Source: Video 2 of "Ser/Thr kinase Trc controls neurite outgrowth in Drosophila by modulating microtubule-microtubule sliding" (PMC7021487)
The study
The authors ask how microtubule sliding, the transport of microtubules along one another by motors, is regulated in Drosophila S2 cells and neurons. One candidate they test is the Ser/Thr NDR kinase Tricornered (Trc).

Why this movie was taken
It compares control and Trc-depleted neurons in a sliding assay. Neurons were dissociated from third-instar larval brains, plated on ConA-coated glass and imaged by spinning disk confocal; the methods give 1 h after plating for sliding assays. Left panel: control (Ctrl). Right panel: Trc RNAi. Both express photoconvertible tdMaple3-alpha-tubulin 84b under the motor neuron driver D42-Gal4, which also drives the RNAi. Tubulin was photoconverted only in a constrained region of the cell before filming; red is taken to be this photoconverted tubulin (the colour is not defined in the caption). Unconverted tubulin is not displayed. One image per minute, printed clock 0 to 10 min; the file repeats frames. Scale bar 10 µm.

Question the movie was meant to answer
How does the distribution of photoconverted microtubules behave over time in control and Trc RNAi neurons, and does it differ between them?

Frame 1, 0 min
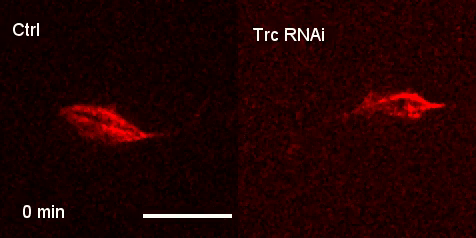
These are young motor neurons, about an hour after plating if the general protocol applies, an age at which dissociated fly neurons are beginning to build processes. Their microtubules carry tdMaple3-tubulin, and the photoconverted pool marks polymer that was in one region before filming. Growth at microtubule ends would not by itself move that marked lattice, so filaments carrying the mark into unmarked cytoplasm would point to transport. In earlier Drosophila work, kinesin-1 slides microtubules along one another and so pushes out young neurites (PMC4739764), and loss of the kinesin-6 Pavarotti causes excessive sliding (PMC5374676). Whether Trc also restrains sliding, promotes it or has no effect is the open question: loss of a brake should make the marked pool spread more than in control.

At time zero, both neurons hold most of their marked tubulin in a compact, tapered array about 10–12 µm long, but neither starts with a fully unmarked process. In control, several aligned strands converge on one thin tip, and a faint, straight trace lies about 5–6 µm beyond it, so a process probably already exists and holds a little mark. The Trc-depleted neuron has a strong bundle arching along one edge into a short, bright point, a denser patch beneath it, and a weak tail at the opposite end. About 6 µm past that tail sits a faint, isolated spot, which may be marked tubulin in the far part of a process. One frame cannot show sliding; it sets the baseline. Unconverted tubulin is not displayed, so cell outlines are unknown, and the two panels seem to be scaled differently, so each neuron is best compared with itself.

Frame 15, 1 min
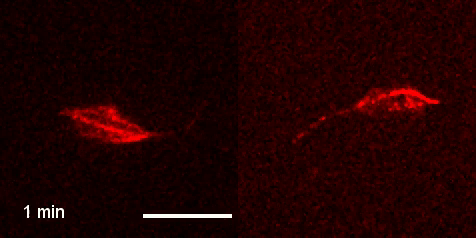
In the Trc-depleted neuron, marked tubulin now lines a thin process at the end that had only a weak tail. A broken line of short segments reaches roughly 6 µm beyond that tail, while the base of the process brightens and the patch beneath the arched bundle becomes thinner and more scattered. Motors, probably kinesin-1, sliding marked microtubules out of the cell body would do this, and 6 µm in a minute is a plausible speed for a motor. The line ends within about 1 µm of the faint spot seen at time zero, however, so a process with some mark near its end may already have existed. What has changed for certain is the filling of the stretch in between, not the reach of the front. The whole cell body also shifts by about 0.5 µm, so the process coming into focus could contribute, as could soluble tubulin joining local microtubules.

The control neuron rearranges its strands within almost the same outline. The faint trace beyond its tip is now a straight segment 3–4 µm long that starts closer to the cell body than before, so an existing process carries a little marked polymer, perhaps a filament sliding inward. The difference between the cells is therefore in how much mark the process gains, which fits loss of a brake on sliding, but it is one interval in one cell pair.

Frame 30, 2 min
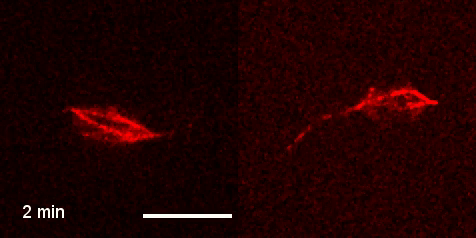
Marked microtubules keep moving into the thin process of the Trc-depleted neuron. The farthest segment advances about 1 µm, reaching the place where the faint spot lay at time zero, which fits filaments filling an existing process rather than building a new one. The distal segments now form a longer stretch, and marked polymer at the base reaches farther into the process while gaps persist between them. That broken pattern favours discrete transported filaments over a spreading soluble pool. In the cell body, the arched bundle has thinned along its middle and two strands now converge on the opposite point. A short spur of polymer also stands out sideways at the base of the process, so the array is being reorganised there too.

The control neuron's microtubules do move: its strands straighten into two aligned bundles, and the array shifts about 1 µm toward its tip, perhaps partly through cell movement. The straight segment in its process has faded to little more than a spot about 4 µm beyond the tip, so the mark there has slid back, dimmed or left focus rather than advanced.

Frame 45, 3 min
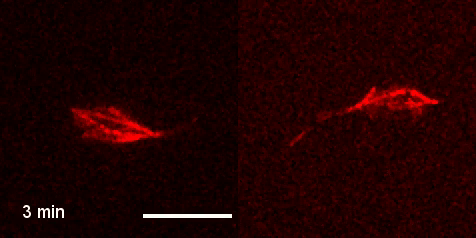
Outward movement of marked microtubules has stalled in the Trc-depleted neuron. The farthest filament sits slightly closer to the cell body than a minute ago, and the distal segments now read as one straight stretch 2–3 µm long, with a diffuse patch and gaps behind it. This fits filaments that have reached the end of an existing process, or a pause or small reversal between bursts of sliding; slight retraction of the process is also possible. At its base, the sideways spur and the neck polymer now form one straight bundle running from the edge of the cell body into the neck, perhaps filaments being aligned for later entry.

The control neuron keeps remodelling its array, with several strands fanning back from the tip and denser polymer along one side. The trace in its process is more continuous, running about 4 µm beyond the tip to a faint spot, but it carries no more mark than before. The contrast persists, though it did not widen this minute.

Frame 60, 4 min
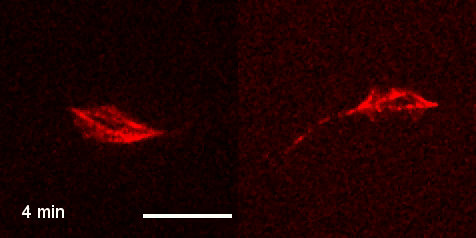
Marked microtubules are moving outward again in the Trc-depleted neuron. The farthest clear segment lies about 1 µm beyond its last position, and a very faint spot some 2–3 µm farther could be another filament, though it is close to background. This weakens my idea that the filaments had reached the end of the process; a pause between bursts, or a process that is itself lengthening, fits better. Behind the front, the diffuse patch has given way to a thin segment, and short pieces now line most of the process, as expected if filaments keep entering from the cell body. At the base, marked polymer has thickened where strands converge, while a lower strand now runs across to the opposite point, so the source array is still being rearranged.

The control neuron reshuffles its strands into two main bundles around a clearer gap, with its outline nearly unchanged. The trace beyond its tip is no stronger, so the difference in export persists.

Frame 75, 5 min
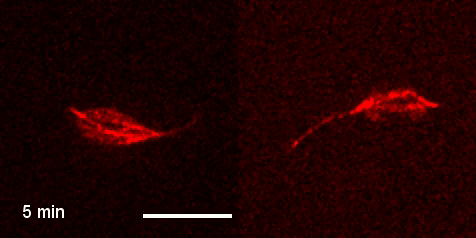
The Trc-depleted neuron redistributes marked microtubules along its process rather than sending them farther out. The separate segments have joined into a nearly continuous curved line from cell body to front, mostly because the near half has gained polymer, as expected if more filaments enter and overlap there. The process as a whole holds about as much mark as a minute ago, so some of this is rearrangement within it. The bright end of the line lies about 1 µm closer to the cell body, with only faint signal reaching the previous position, so leading filaments may have slid back or left focus. The fainter spot I noted beyond it is gone, leaving little support for process lengthening. At the base, the splayed strands have condensed into a thick bundle pointing into the neck, probably filaments lining up to enter.

The control neuron shows its process more clearly: a curved trace runs about 4 µm beyond the tip to a faint spot. Mark has been present along this stretch since the start, so the change is a small gain at most and may be focus. Strands in the main array keep rearranging.

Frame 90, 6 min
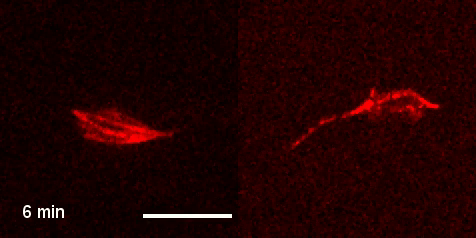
The Trc-depleted neuron keeps loading marked microtubules into its process without pushing the front farther. Polymer along most of the process has become stronger and now resolves into short, overlapping segments, while the farthest end stays within about 0.5 µm of where it was. Filaments arriving behind a stationary front fit continued sliding into a process whose end, or whose leading filaments, are stalled. In the cell body, the lower strand has thinned and broken up, leaving a patch near the opposite point, while the arch looks more continuous. Some of that polymer probably fed the process, though focus could contribute. The short sideways spur at the base has returned at the place where it stood from 2 to 4 min, so filaments seem to enter the same corner of the cell body repeatedly.

The control neuron's array carries a brighter stub about 1 µm beyond its tip, so some marked polymer does move there. The fainter trace farther out drops close to background, so the total mark beyond the array does not rise. Export remains much smaller than in the Trc-depleted cell.

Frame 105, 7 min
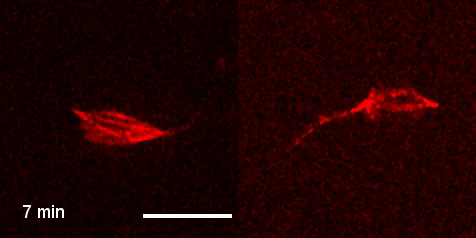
The Trc-depleted neuron keeps its marked microtubules spread along the process, but net export has slowed. The front gains at most about 0.5 µm, as a very faint extension, and the distal stretch is dimmer and broken into short pieces again. Leading filaments may be separating or leaving focus; there is no clear new delivery. At the base, polymer now splays to both sides of the neck: the recurrent spur persists, and the weak polymer at the opposite corner of the cell body has brightened. Some filaments are probably being pushed or bent across the axis instead of entering. In the cell body, the arch has weakened and a lower strand has re-formed, leaving polymer around a dim centre, perhaps the nucleus.

The control neuron shifts its array about 0.3 µm toward the process, and dense polymer now covers part of the short stub, so less of it stands clear. A faint, curved trace again reaches about 4 µm beyond the tip, so the process and its small content persist and flicker near detection. The export difference between the cells remains.

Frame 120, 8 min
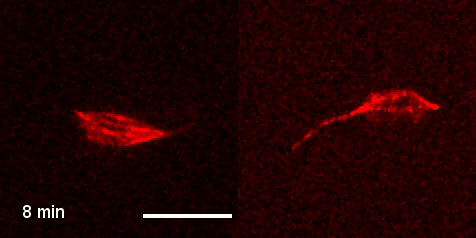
The Trc-depleted neuron evens out the marked microtubules along its process without a measurable net gain. The broken distal pieces become a nearly continuous line, while the outermost micrometre or so is dimmer and the front stays within about 0.5 µm of its last position. Filaments sliding past one another inside the process would do this, as would filaments returning to focus; fresh delivery from the cell body is possible but not shown. At the base, both spurs have shrunk and polymer again tapers more smoothly into the neck. The spur has come and gone at one fixed place, which fits filaments repeatedly entering and leaving a corner of the cell body, rather than swinging at random. Within the cell body, the arch is more continuous and the lower strand is weaker and patchier, so the source array is still being reorganised.

The control neuron again reshuffles strands inside an almost fixed outline. Its faint trace persists for about 3 µm beyond the tip without strengthening, as expected of an existing process receiving little marked tubulin. The difference lies in export, since microtubules rearrange within both cell bodies.

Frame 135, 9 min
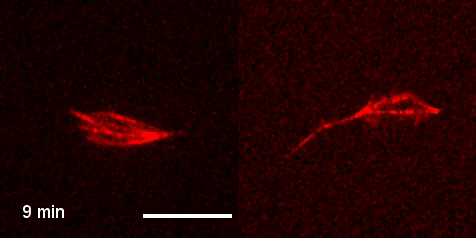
The Trc-depleted neuron pushes its marked microtubules slightly farther out: the line in the process stays continuous, gains polymer in its middle stretch, and its faint front lies nearly 1 µm beyond its last position. About half of this is a shift of the whole array toward the process side, so the net gain is modest, but it suggests a slow, intermittent advance rather than the fixed front I proposed. A bend now stands out midway along the process, perhaps where polymer buckles under load or the process itself curves. In the cell body, the patchy lower strand has become a straight bundle running from the base almost to the opposite point, with a clear gap separating it from the arch. Filaments have probably aligned along two routes around an excluded region, possibly the nucleus, though focus could sharpen this view.

The control neuron's array lengthens by about 0.7 µm in all as its strands straighten, as expected if some filaments slide apart. Its tip pushes a little farther into the process and carries a short stub again, but the trace beyond has weakened, so little polymer is exported over a distance.

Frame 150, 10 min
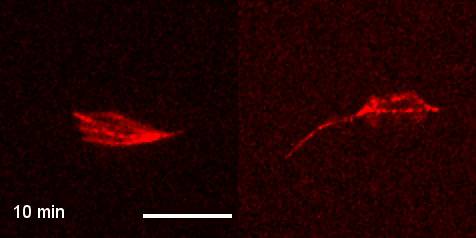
The Trc-depleted neuron shifts marked microtubules toward the far half of its process while supply through the neck thins. The distal line becomes stronger right up to its end, which barely moves, while the stretch next to the cell body breaks into short pieces. Filaments sliding outward faster than they are replaced would do this, though focus could contribute. The midway bend persists, so the process itself probably curves there. At the base, polymer bunches, as if some filaments are held up at the entrance.

The control neuron's array ends in a slightly clearer stub, about 1.5 µm long, which reaches no farther than a minute ago. The fainter trace beyond it is now close to background, so most marked polymer stays in the array.

Over ten minutes, the Trc-depleted process beyond the original tail goes from about 4% to about 15% of that cell's visible mark, while the distal process of the control stays near 2%. The Trc-depleted front ends about 7 µm beyond the tail, but nearly all of that reach was present by 1 min, and a faint spot lay near it at the start. The lasting change is therefore filling. The control array advances its tip by about 2 µm, over half of it by moving as a whole. This pair fits Trc restraining sliding, but cannot show how it does so, or exclude differences in the processes available.

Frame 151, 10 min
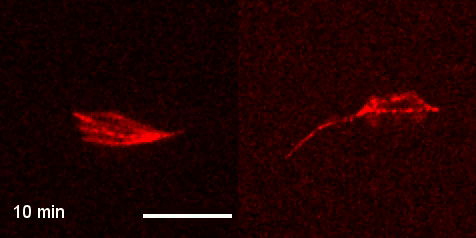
Neither neuron has moved on: this is the 10 min image shown again, with the same clock and the same strands and segments in both cells. The lack of change therefore says nothing about whether sliding has stopped, and the last true interval remains 9 to 10 min.

The state at the end of filming stands as described. The Trc-depleted neuron holds marked microtubules along the whole visible process as well as in its cell body, while the control neuron keeps nearly all of its marked polymer in the original array, with only a short stub at the tip. That contrast fits Trc normally restraining sliding, but in this one pair of cells it could also reflect where the converted region lay relative to each process. Sliding rates measured across many neurons would be needed to separate these.

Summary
Motors can slide microtubules along one another, and in young fly neurons kinesin-1 sliding is known to help push out neurites (PMC4739764). Photoconverted tubulin marks one set of filaments, so their transport shows as mark entering unmarked or weakly marked cytoplasm.

At 0 min, both neurons hold most of their mark in a compact array, with a faint trace farther out in control and a faint spot near the later front in the Trc-depleted cell. By 1 min, the Trc-depleted neuron has broken marked segments along a thin process, about 6 µm beyond its original weak tail. Filaments then mainly fill in behind this front: marked polymer lines the process by 5–6 min, and the share of visible mark beyond the tail rises from about 4% at 0 min to about 13% at 6 min and 15% at 10 min. The front creeps to about 7 µm beyond the tail, partly because the whole cell shifts.

The control neuron reshuffles its strands throughout. Its array moves about 1.3 µm toward its process, and the array's tip advances about 2 µm. The faint trace beyond fades rather than advances, and the distal process holds about 2% of the mark from start to end.

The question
Marked microtubules redistribute differently in these two neurons. In the Trc-depleted cell they fill a process from the cell body, clearest when 0 min is compared with 1, 6 and 10 min. In control they mostly rearrange within the array, with little export even at 10 min. The difference is clear for this pair and fits Trc normally restraining sliding.

The movie answers the general question only partly: there is one cell per condition, unconverted tubulin is not displayed, the panels seem to be scaled differently, and the processes and converted regions may not match. Soluble tubulin or focus could add signal, especially in the first minute. A control neuron in Video 9 of the same paper carries moving marked segments along a roughly 15 µm process, so such export is not absent from controls. Rates across many cells are needed. The movie does not identify the motor or Trc's target.

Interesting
1. The Trc-depleted neuron exports marked filaments from one end only; its opposite point never extends. Filament polarity may direct sliding, or only one end may have a process. The asymmetry is clear here, its cause uncertain, and a Trc-depleted neuron in Video 9 shows mark in processes on more than one side. Imaging plus-end comets and a membrane marker alongside the mark would test this.

2. Nearly all of the Trc-depleted front's reach is present by 1 min, and then filaments fill in behind it. The process may have existed beforehand, with its end or cortical anchoring stalling the leading filaments. I am fairly sure of the filling, much less of any early advance. Imaging several times a minute with a membrane marker, starting before photoconversion, would separate these.

3. Control microtubules keep rearranging inside the cell body without much export. Trc might limit entry into processes more than movement itself, although bending or cell movement could explain the reshuffling, and the Video 9 control argues against a general block on entry. This is speculative. Tracking filaments separately in cell body and neck, with and without kinesin-1 depletion, would test it.

